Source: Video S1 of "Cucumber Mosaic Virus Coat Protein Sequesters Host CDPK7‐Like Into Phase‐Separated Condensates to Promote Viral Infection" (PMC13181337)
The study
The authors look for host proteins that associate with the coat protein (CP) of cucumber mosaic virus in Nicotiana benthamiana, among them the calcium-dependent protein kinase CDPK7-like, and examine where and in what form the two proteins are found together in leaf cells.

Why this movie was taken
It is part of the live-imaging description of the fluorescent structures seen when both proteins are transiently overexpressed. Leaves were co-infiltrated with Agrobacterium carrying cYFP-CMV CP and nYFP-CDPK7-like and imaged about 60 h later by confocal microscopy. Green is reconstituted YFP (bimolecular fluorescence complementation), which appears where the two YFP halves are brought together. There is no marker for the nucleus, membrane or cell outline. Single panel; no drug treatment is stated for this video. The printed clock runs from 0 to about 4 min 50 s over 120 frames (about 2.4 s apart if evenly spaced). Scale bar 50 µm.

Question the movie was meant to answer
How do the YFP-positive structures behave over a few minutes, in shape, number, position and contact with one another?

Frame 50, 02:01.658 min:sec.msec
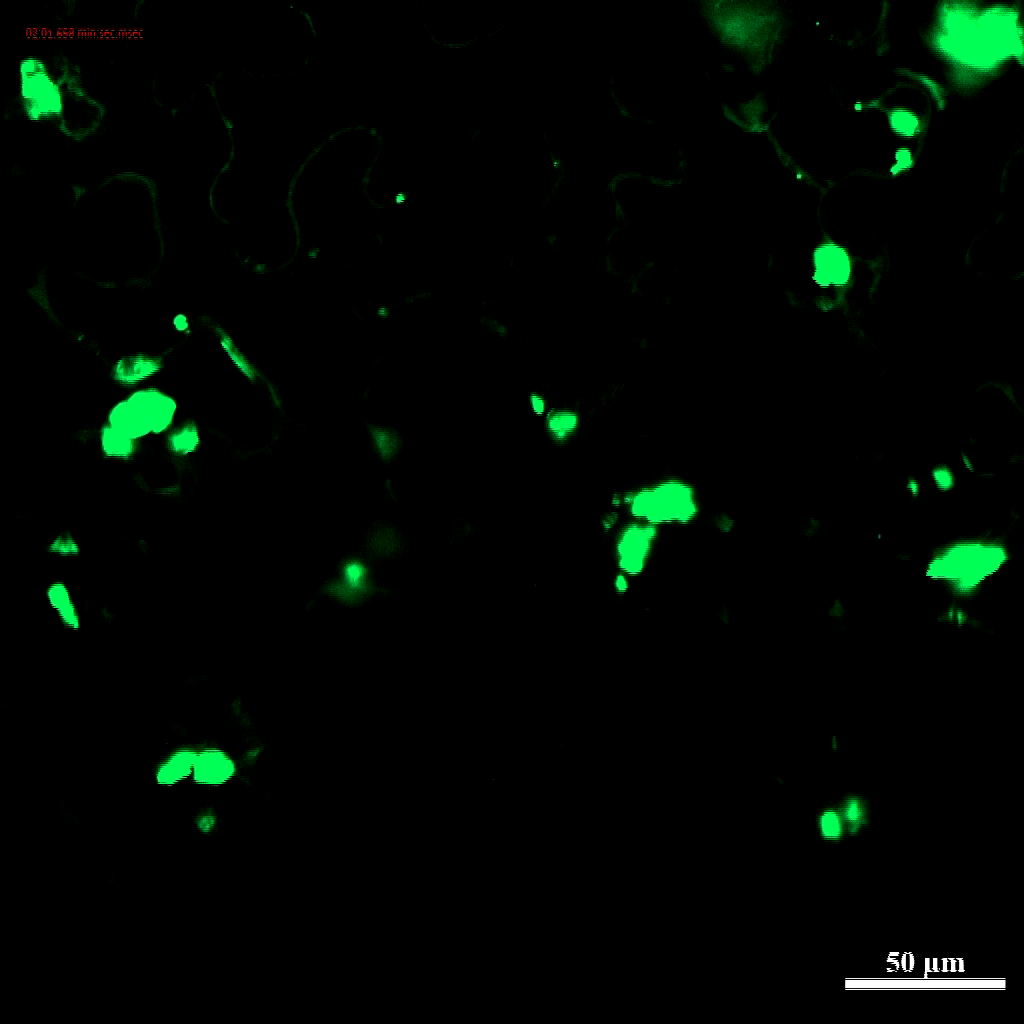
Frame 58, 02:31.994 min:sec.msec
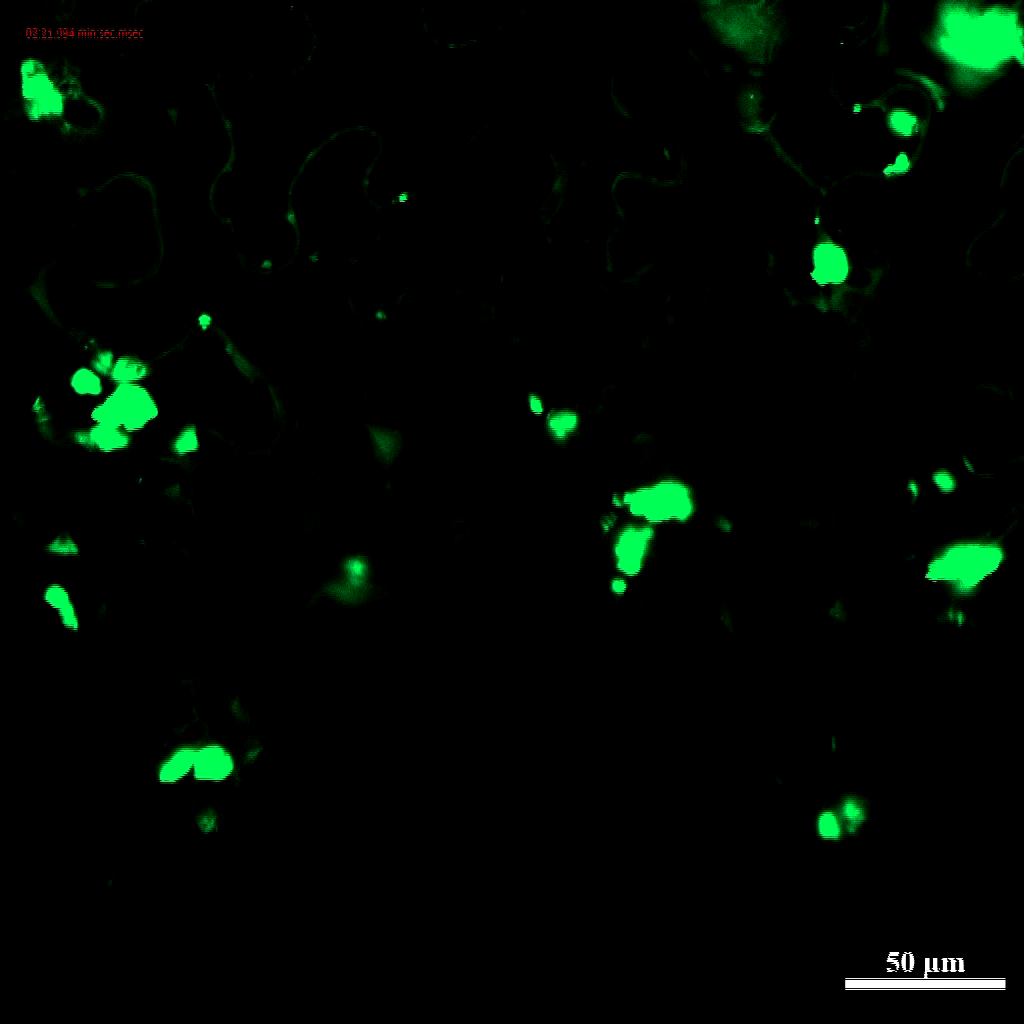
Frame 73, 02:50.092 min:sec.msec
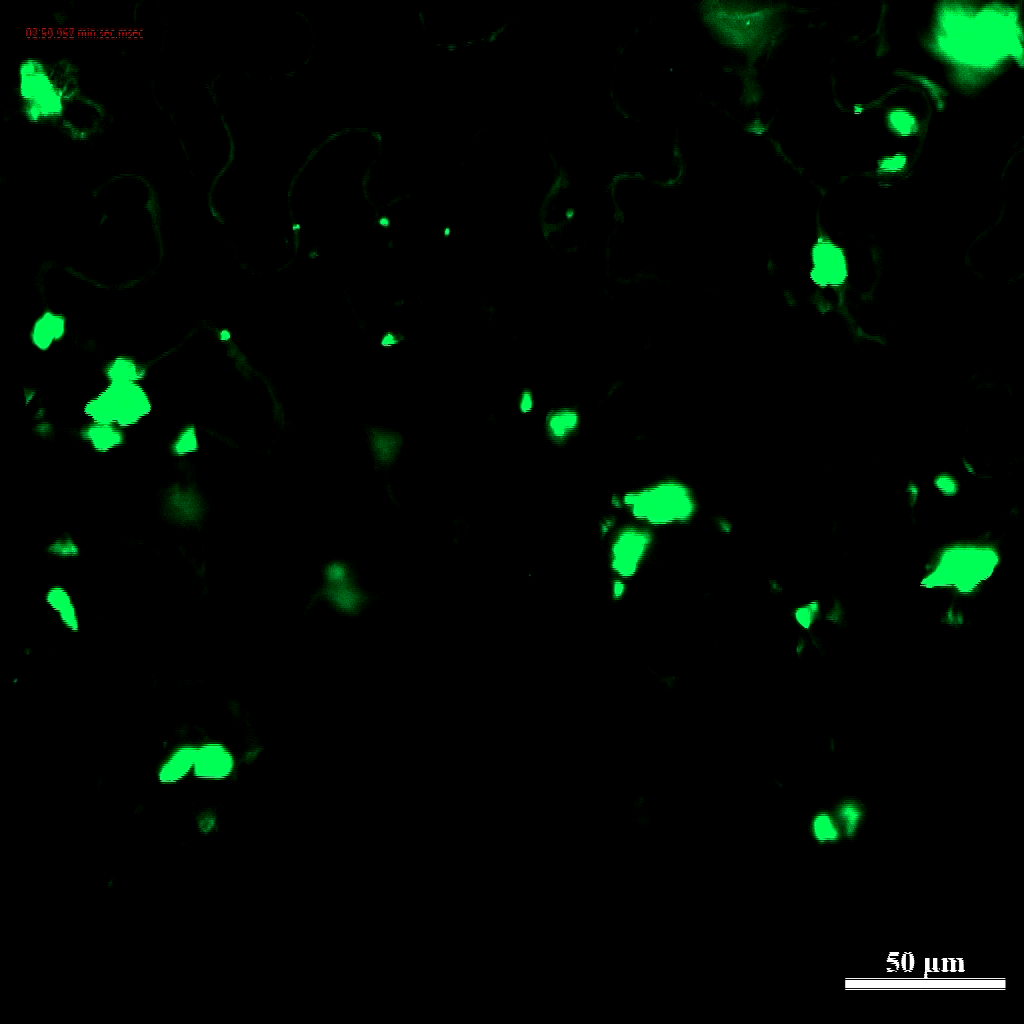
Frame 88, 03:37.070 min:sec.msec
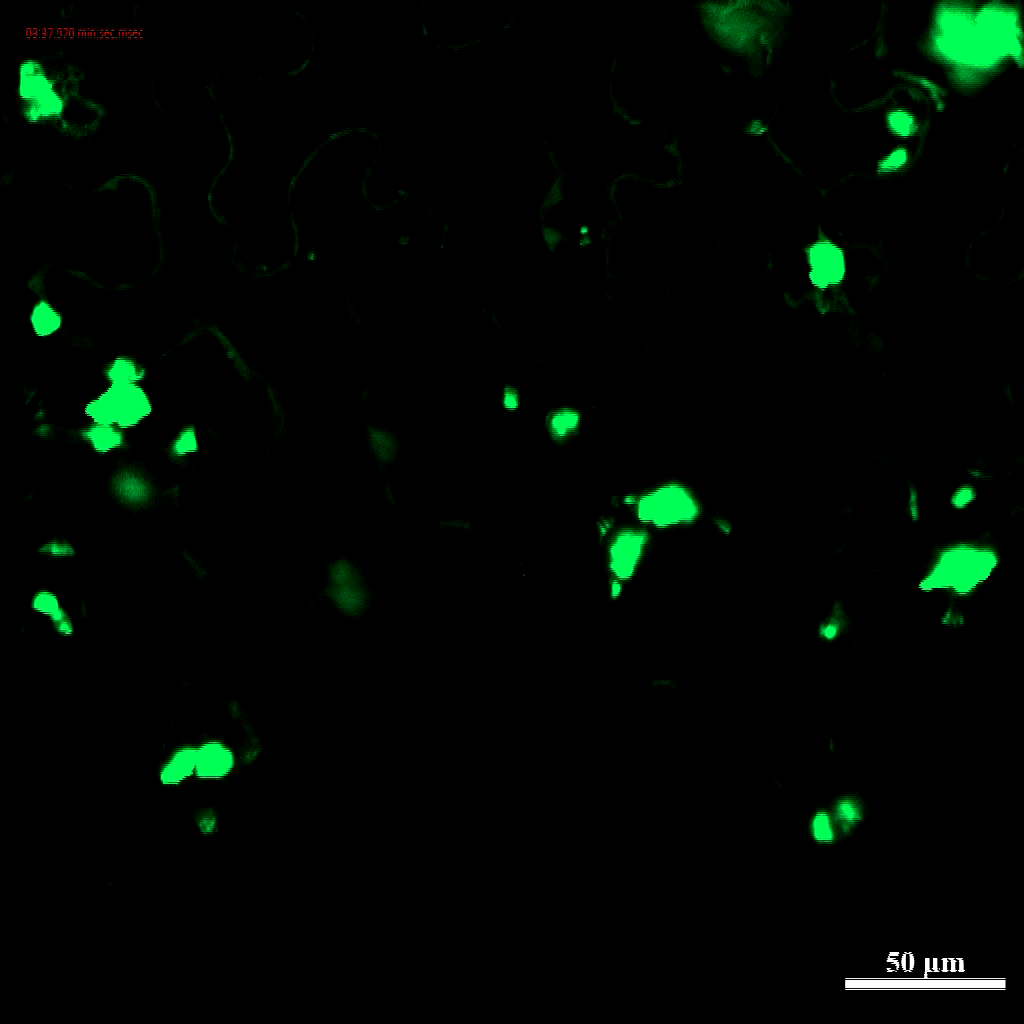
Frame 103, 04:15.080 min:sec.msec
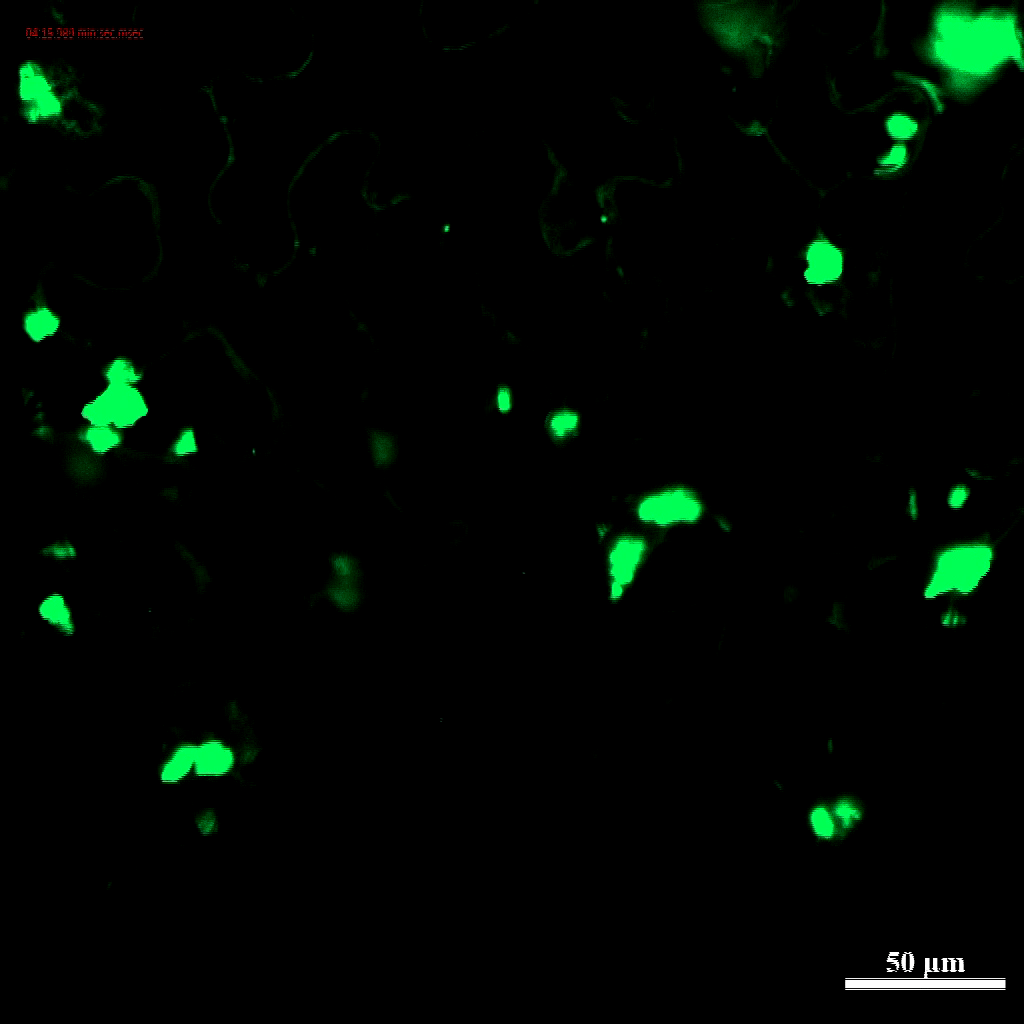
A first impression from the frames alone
A freed body gathers several fragments into one near-round body within about a minute. Seen: a compact body separates (about frames 52-58), meets textured, unsaturated fragments as a chain (62-69), then shares one outline that shortens to nearly round (72-89). It does not come apart again before the end. Inference: this is the best candidate for relaxing coalescence, and it contrasts with other contacts that reversed. The fragments look grainy before joining and uniform afterwards, which could be real mixing or only saturation. Packing, rotation or overlap in depth could give the same outline.

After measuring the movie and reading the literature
A glowing body joins fragments and looks rounder
In a leaf cell making a virus coat protein and a plant kinase, one bright body leaves a clump, meets smaller grainy pieces and then shows a single, nearly round outline, but this one event in an over-bright single-plane movie cannot show whether the pieces truly fused like liquid.

The decisive tests, volume from a z-stack and mixing of labelled partners, cannot be made from these files, so this report concerns the outline of one event. 

A bright body leaves the largest cluster: it is a lobe at frame 54 and separate by 56. It meets grainy fragments, shares an outline from 63, forms a chain to 69 and then becomes compact. Its aspect ratio falls from 1.96 to 1.15 between frames 70 and 76, at every threshold tried. Two details need correcting. One fragment fades where it is instead of clearly joining, and the joined body becomes somewhat less round near the end.

In a rough count, 21 outline joins were flagged in this movie; 15 came apart within 20 frames, and of 5 distinct lasting ones only this event was close to round 20 frames later. The count includes flicker and missed the published S2 fusion, so it is a guide only. Elongated bodies followed from frame 60 to 120 mostly kept their shape: none of 7 here and none of 4 in S2 ended near round, though some shortened. A touching pair kept an aspect ratio above 2 for the whole movie.

The cause of the rounding is untested. About three quarters of the body is at the intensity ceiling before and after, so loss of grain carries little information; a similar body in S3 at lower gain stays grainy for five minutes. Rounding coincides with parking and with loss of a fifth of the visible area, which later rises by about 40 % with no visible partner. In S2 a body grew and rounded with no joining in every third frame viewed, so a change of depth can imitate relaxation. For fusion stand the smooth decay, the lasting join and a spherical estimate that fits only early. Two small S2 joins also became rounder.

The paper shows the same cluster releasing the same body in Fig. 2A 'Fission' and cites Videos S1 and S2 for fusion. It does not plot the later joining or measure any contact. Fusion and splitting of virus-protein granules in this leaf system are already published. The finding is an unplotted case of a known behaviour. What it adds is a caution about reading fusion from saturated single-plane images.

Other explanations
1. True liquid-like coalescence, about 0.35. For: smooth AR decay (tau 5.4 s), no split, and a post-hoc estimate of 597 + about 200 px as spheres gives about 670 px against 648-674 at frames 77-87. Against: it assumes equatorial sections and an unmeasured fragment; area then rises to 906; touching neighbours do not relax. In-cell FRAP in the paper does recover, to about 0.35-0.4, which allows some mobility.
2. Saturation alone explains grainy-to-uniform, about 0.85 for texture only. For: saturated fraction of the body is about 0.76 before and after; fragments have only small saturated cores; S3 bodies are grainy at lower gain. Against: no direct test at this gain.
3. Pure overlap in depth without adhesion, about 0.15 (inside the 0.6). For: no z-stack, unstable area. Against: parts move together and stay joined about 50 frames.
4. Splice, repeat or drift, <0.03: clock regular in 48-67, no zero frame differences, registration stable after 61.
5. A membrane or nuclear compartment pushing or enclosing the bodies: cannot tell, no marker.

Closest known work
Nearest opened: PMC12366689 (passages): rice stripe mosaic virus P granules fuse and split in N. benthamiana; FRAP about 36 % in 120 s. Same: leaf system, fusion and division. Differs: virus, protein, direct GFP tag.
PMC13181337 (opened): same movie; fusion claimed generally, the separation plotted, this joining not plotted or measured.
PMC8887900 (opened, passages): BYSMV P granules move on ER/actin and fuse; FRAP 56.7 % in 150 s; LatB reduces trafficking. Differs: virus and protein.
PMC12854901 (opened, passages): synthetic condensates in N. benthamiana; fusion of nuclear ones not observed.
PMC8483311 and PMC8514506: abstracts only (p26/fibrillarin droplets; viscoelastic condensate fusion).
Liang et al. 2023 New Phytol (actomyosin-driven coalescence): title only, via; search did not return it.
Left as new: only the measured time course of this one contact and the count of neighbours that do not relax.

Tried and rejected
Threshold-40 tracking followed the main cluster, not the body. Window intensity sums rejected as mass evidence because of saturation and neighbours. Misplaced pair and cluster seeds discarded and reseeded. Cluster at threshold 250 not used (7.8 px jump). Other colour channels: no hidden range. Sphere volume match kept only as weak support for fusion. Join census kept as approximate: it includes threshold flicker and missed the known S2 fusion.

